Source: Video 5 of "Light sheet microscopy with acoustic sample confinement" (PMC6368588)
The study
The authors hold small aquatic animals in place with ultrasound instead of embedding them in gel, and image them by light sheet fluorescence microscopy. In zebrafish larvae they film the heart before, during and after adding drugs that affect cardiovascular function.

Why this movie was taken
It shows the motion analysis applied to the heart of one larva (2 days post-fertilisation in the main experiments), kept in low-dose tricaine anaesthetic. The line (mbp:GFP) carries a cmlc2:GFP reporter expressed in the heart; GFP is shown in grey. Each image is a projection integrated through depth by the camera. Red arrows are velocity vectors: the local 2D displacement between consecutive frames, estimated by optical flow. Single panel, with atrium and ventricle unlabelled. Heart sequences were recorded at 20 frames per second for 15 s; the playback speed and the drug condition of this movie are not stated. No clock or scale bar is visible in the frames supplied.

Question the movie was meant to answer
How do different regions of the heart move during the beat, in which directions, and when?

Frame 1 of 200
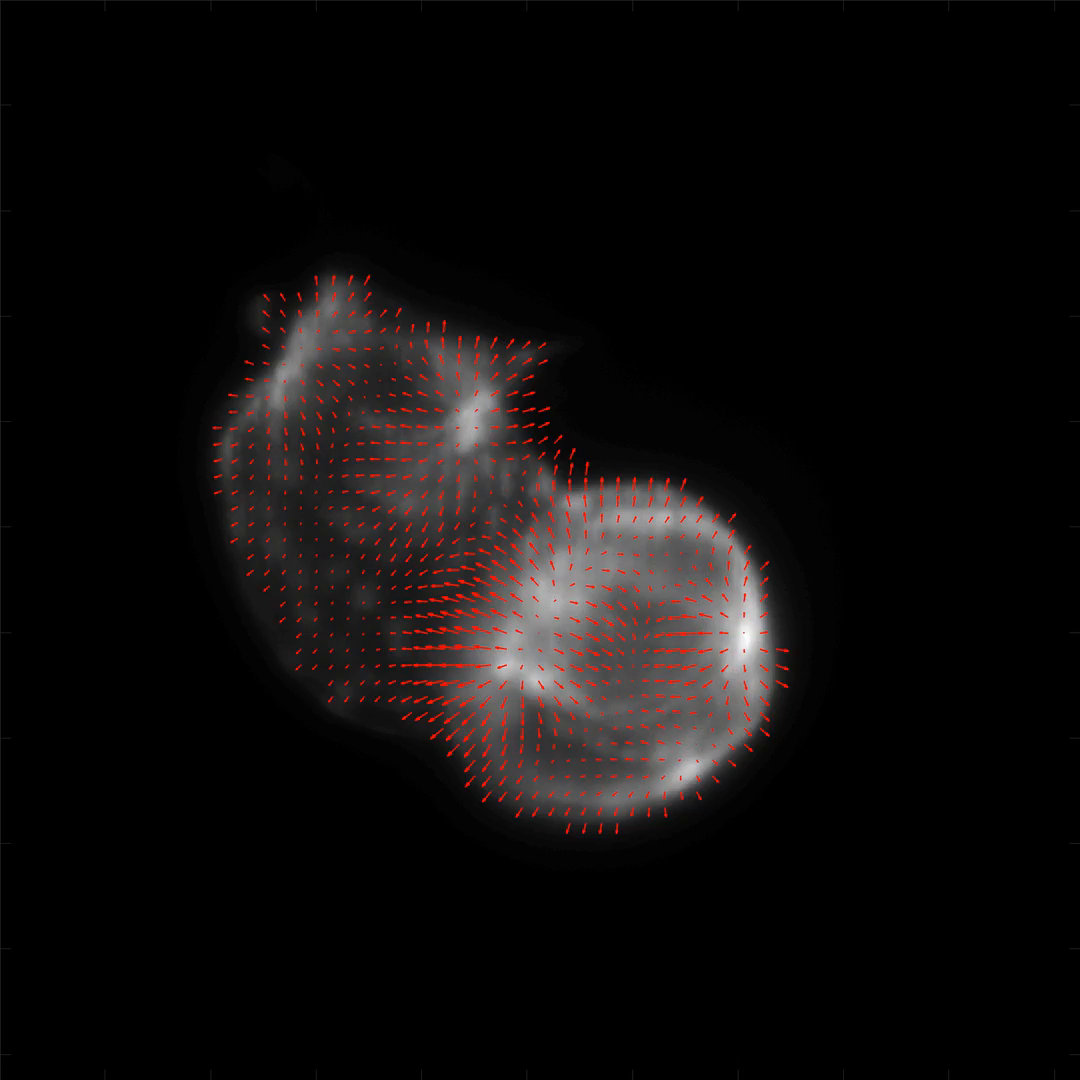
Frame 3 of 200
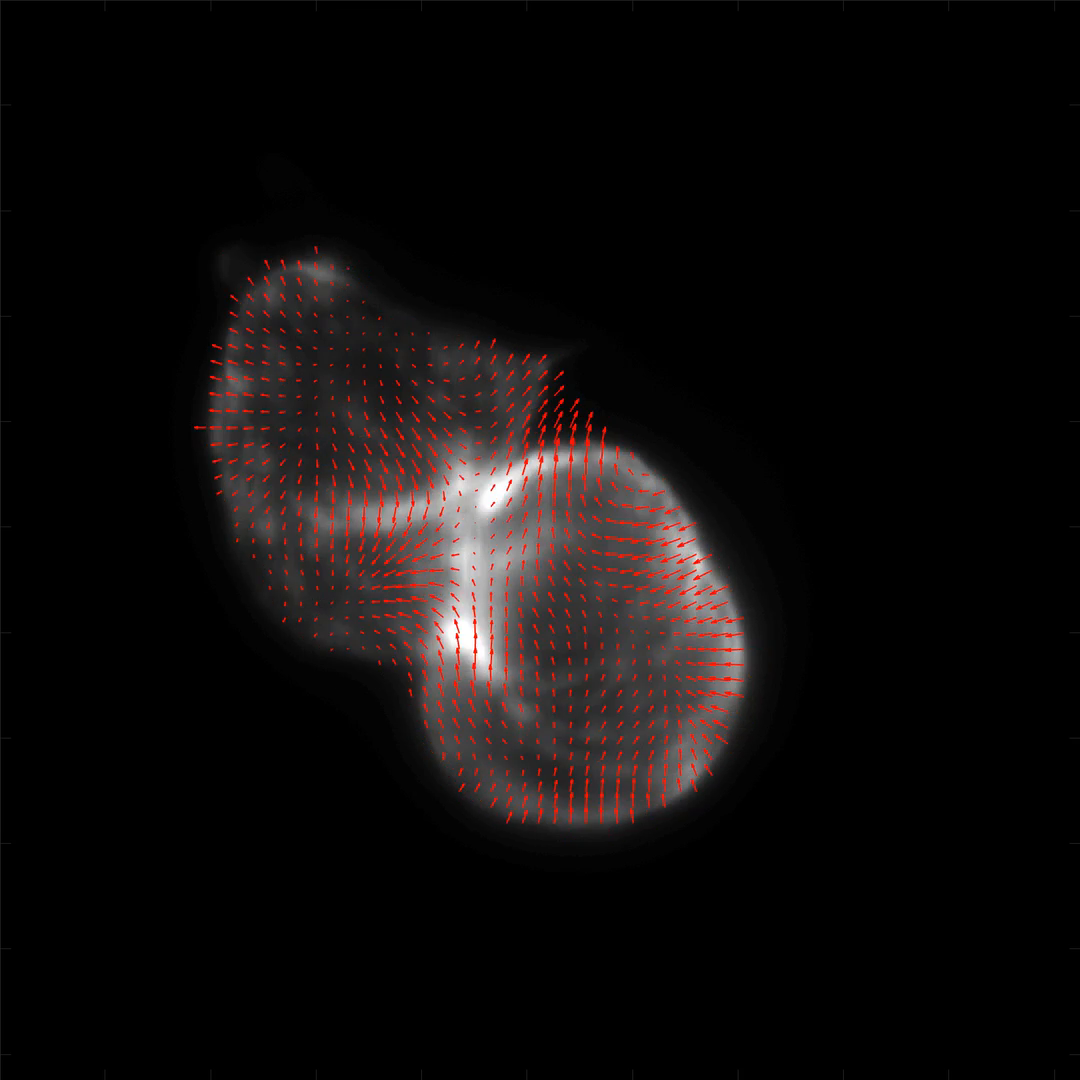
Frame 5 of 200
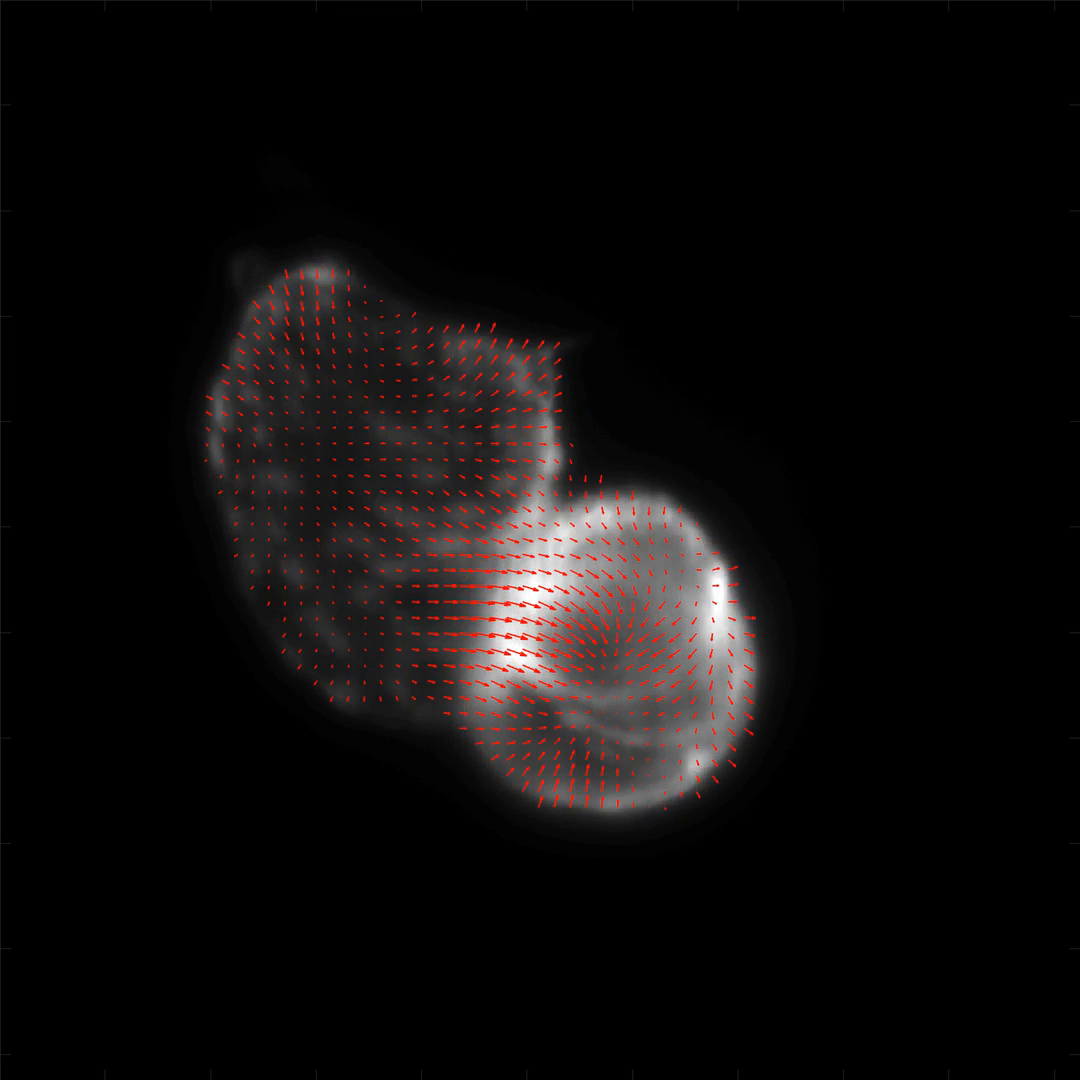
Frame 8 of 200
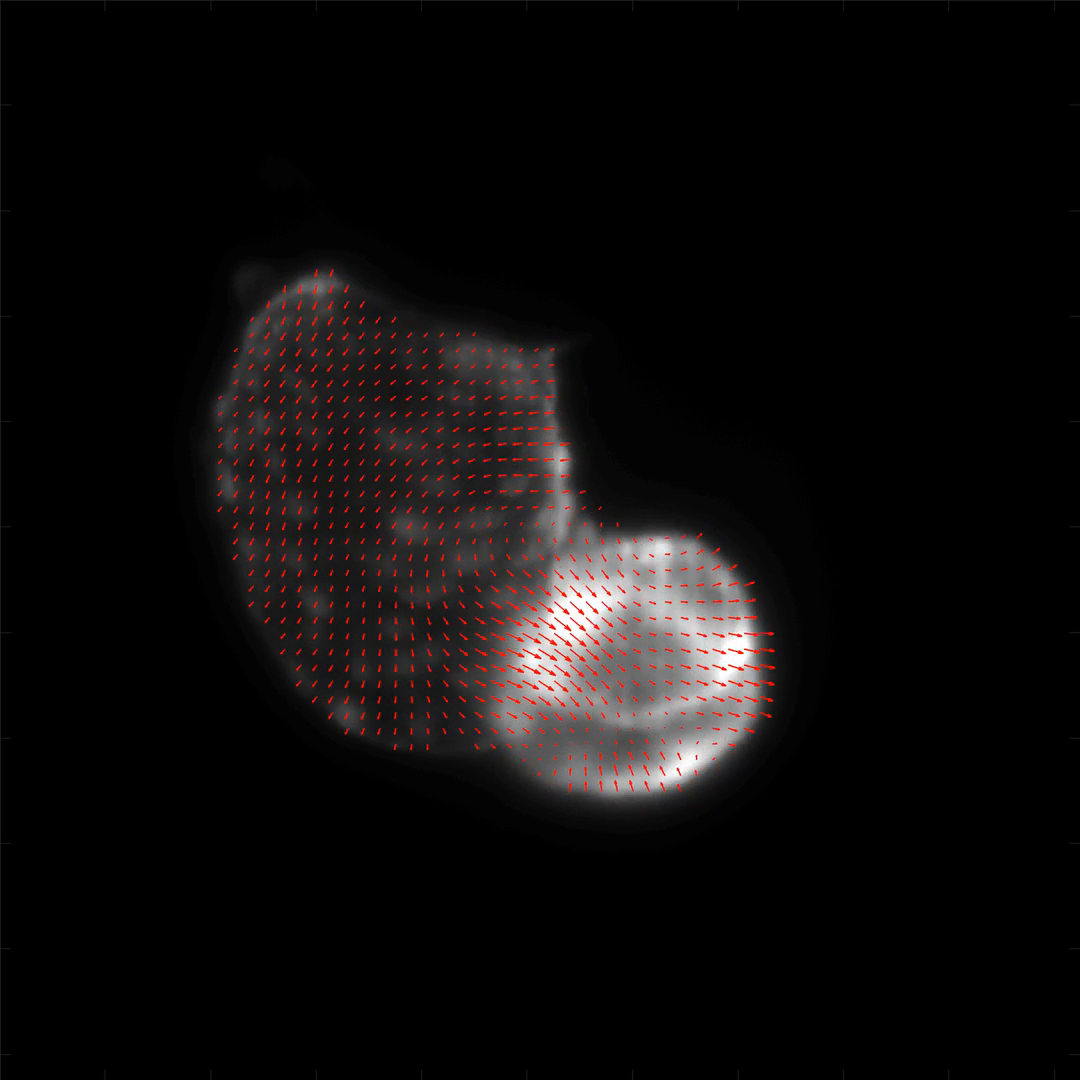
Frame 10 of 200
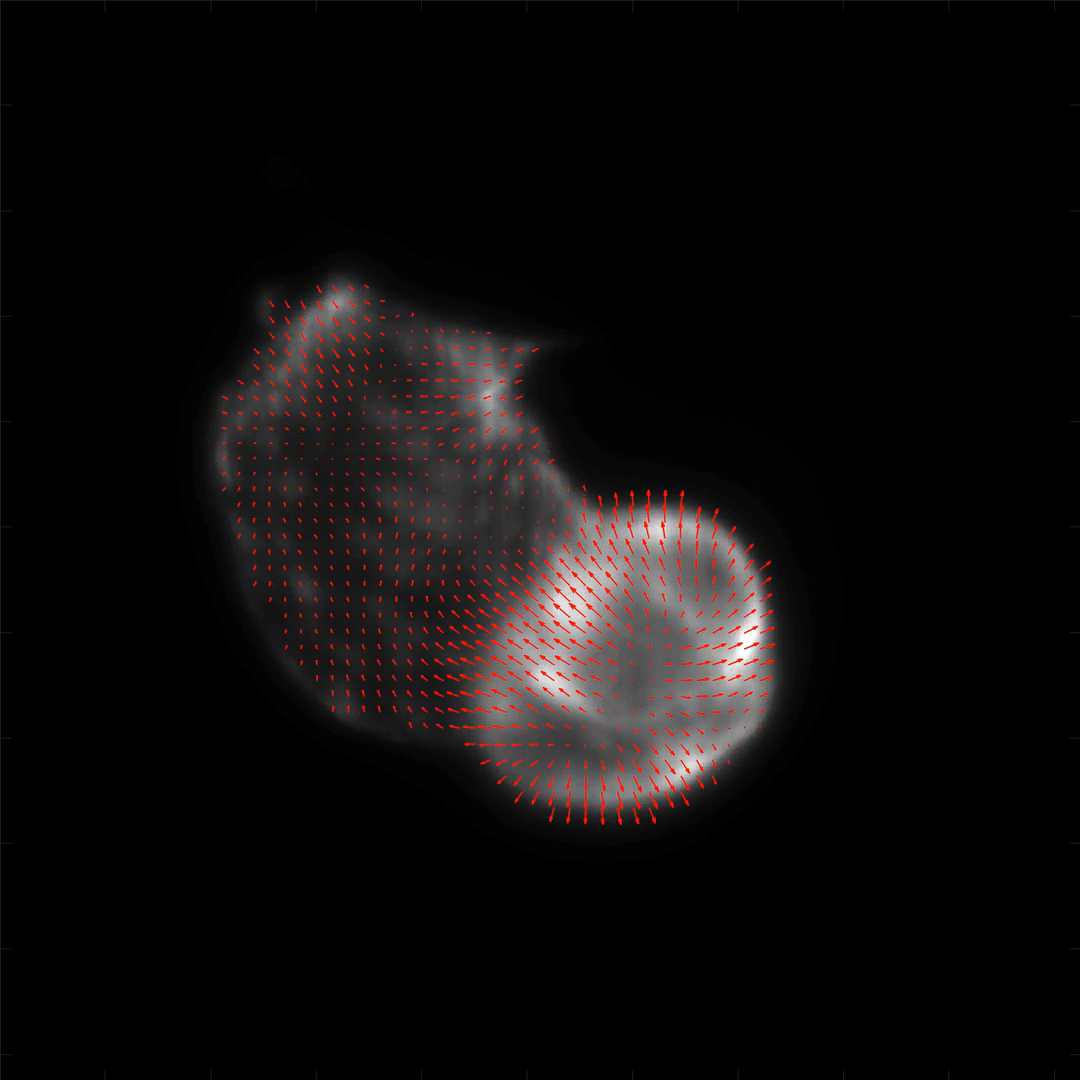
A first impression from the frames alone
Atrial contraction starts as two facing dents, possibly one ring-like constriction in profile. Seen: in frames 1, 10, 29 and 57 the flank and the concave wall each draw in and brighten at roughly the same distance from the ventricle. In frame 86 the concave-side fold has moved nearer the canal and its haze reaches into the atrium. The notes treat these as two patches. Inference: an annular squeeze near the inflow would look like this in a depth projection, and it could limit venous backflow before valves mature as well as push blood toward the canal. Two independent buckles between fixed points would look similar.

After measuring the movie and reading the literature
Atrium squeezes as a band from the inflow
In one larval fish heart, every sampled atrial beat began with two dents on opposite walls near the vein end, and the wall seen between them contracted too, as a band that moved towards the ventricle; this fits the already known ring of pacemaker cells, but a full ring was not shown.

Three things this finding needs cannot be tested here: depth imaging to show a closed ring, calcium to show its cause, and red-cell tracking to show any effect on backflow. Everything below comes from one heart.

The two facing dents are real. The beat is regular enough for 21.5 beats to be sorted into one finely sampled cycle. Near the vein end, the far flank and the concave wall both move inward in 19 of 19 frames from 19 beats, and in none of 32 resting frames. No frames are duplicated, and the arrow-free strain movie of the same sequence shows the dents too.

The wall seen between them takes part. In the phase-sorted images, convergence begins at both inflow corners, joins across the face of the atrium within about 5% of a beat, and moves towards the canal while the inflow end expands again. Optical flow smooths, so I warped a resting image with two isolated pockets: the gap stayed almost empty, while an imposed band was recovered. The real gap converged strongly, and equally in each half of the movie. Brightness, which needs no flow calculation, rose between the dents in 19 of 19 frames and passed from inflow to middle to lower atrium in 21 of 21 beats.

Some measurements spoke against a clean ring. All seven positions were in strict order in only 14 of 21 beats. The flank dent fades at mid-wall. The authors' smoother strain map shows the concave wall first and then a broad contraction. The concave wall leads by about 8-33 ms, less than one frame, and starts together with ventricular relaxation. One moving band remains the best reading; a full ring is inference.

The backflow role gains no support: the projected width falls by only 13-18% and is already recovering at the upper rows while the distal wall is still moving in.

The source paper shows such a frame in Fig. 3c, labelled only as atrial contraction; Fig. 5d plots atrial amplitude without spatial detail. The biology is established. Calcium mapping at 52 hpf found ring-like pacemaker cells at the inflow and a ring-like activation front running into the atrium. Video at 2 dpf showed contraction starting at the inflow and continuing through the atrium. The pacemaker forms a ring by 48 hpf and lies at the inner curvature by 72 hpf. What is left is the outline of that wave in one heart and a small concave-first lead.

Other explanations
1. Two independent buckles between fixed points, about 12%. For: the concave side leads and becomes a deep fold, while the flank dent is smaller, shorter-lived and fades at mid-wall. Against: the face between converges in both halves of the movie and brightens in 19 of 19 frames; the two-pocket control does not give this. A separate fold on a front or back wall crossing the gap is not excluded.
2. Passive deformation by the relaxing ventricle as the main cause, about 8%. For: ventricular area and the concave dent reach 25% at the same phase, -0.13. Against: convergence also starts at the far inflow corner, and the flank dent is far from the ventricle. It probably helps shape the concave fold.
3. Bright patches as tissue crowding, edge-on overlap or halo. This is likely part of the brightening, so brightness is not read as activation. It does not explain outlines moving in at four thresholds.
4. Arrow overlay, duplicated frames or drift, under 2%: no duplicates, strict periodicity, arrows masked, and the same dents in arrow-free Video 6.
5. Concave lead caused by axial-scan timing, threshold choice or ventricular relaxation: not excluded; it ranges from 8 to 33 ms with the definition.

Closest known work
Nearest: PMC5747520 (opened in passages): cell-resolved calcium mapping of the 36-52 hpf zebrafish heart. Pacemaker cells lie in a ring-like arrangement at the atrial inflow; the first activation front is planar and 'ring-like' and travels in a ring-like fashion along the heart. Same: organism, stage, site and direction. Differs: calcium in non-contracting tnnt2a morphants; here wall motion in a beating heart. Left as new: only the outline of the wall motion in one heart and a sub-frame concave-first lead.
PMC3473062 (opened in passages): high-speed video at 2 dpf; contraction starts in the inflow region and continues in the atrium; Isl1 cells form a ring at the adult sinoatrial junction. Same: mechanical onset at the venous pole. Differs: no two dents in profile in the passages read.
PMC7914448 (review, opened in passages): first contractions are peristaltic from the venous pole; pacemaker a ring by 48 hpf, at the inner curvature by 72 hpf.
PMC9409458 (review, opened in passages): peristaltic versus impedance pumping of the early tube. Differs: earlier stage.
PMC4161048 (opened in passages): the action potential starts in the atrium and crosses the canal slowly. Differs: electrical only.

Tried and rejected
Brightness along wall normals gave no clear shared onset and was dropped. Concave points 0 and 4-7 were left out of the onset comparison because the spike or the swelling ventricle takes over the contour. A first bootstrap used unequal point sets and gave a 20 ms lead (95% 14-26); matched points and four thresholds gave 8-33 ms, so only the sign is kept. An earlier estimate of narrowing from summed displacements (about 20%) was replaced by direct width, 13-18%. Video 6 was considered as a repeat but is the same sequence. Searches for atrial backflow and a travelling atrial squeeze brought up no closer paper; the search matches titles and abstracts only. The first loading script failed.

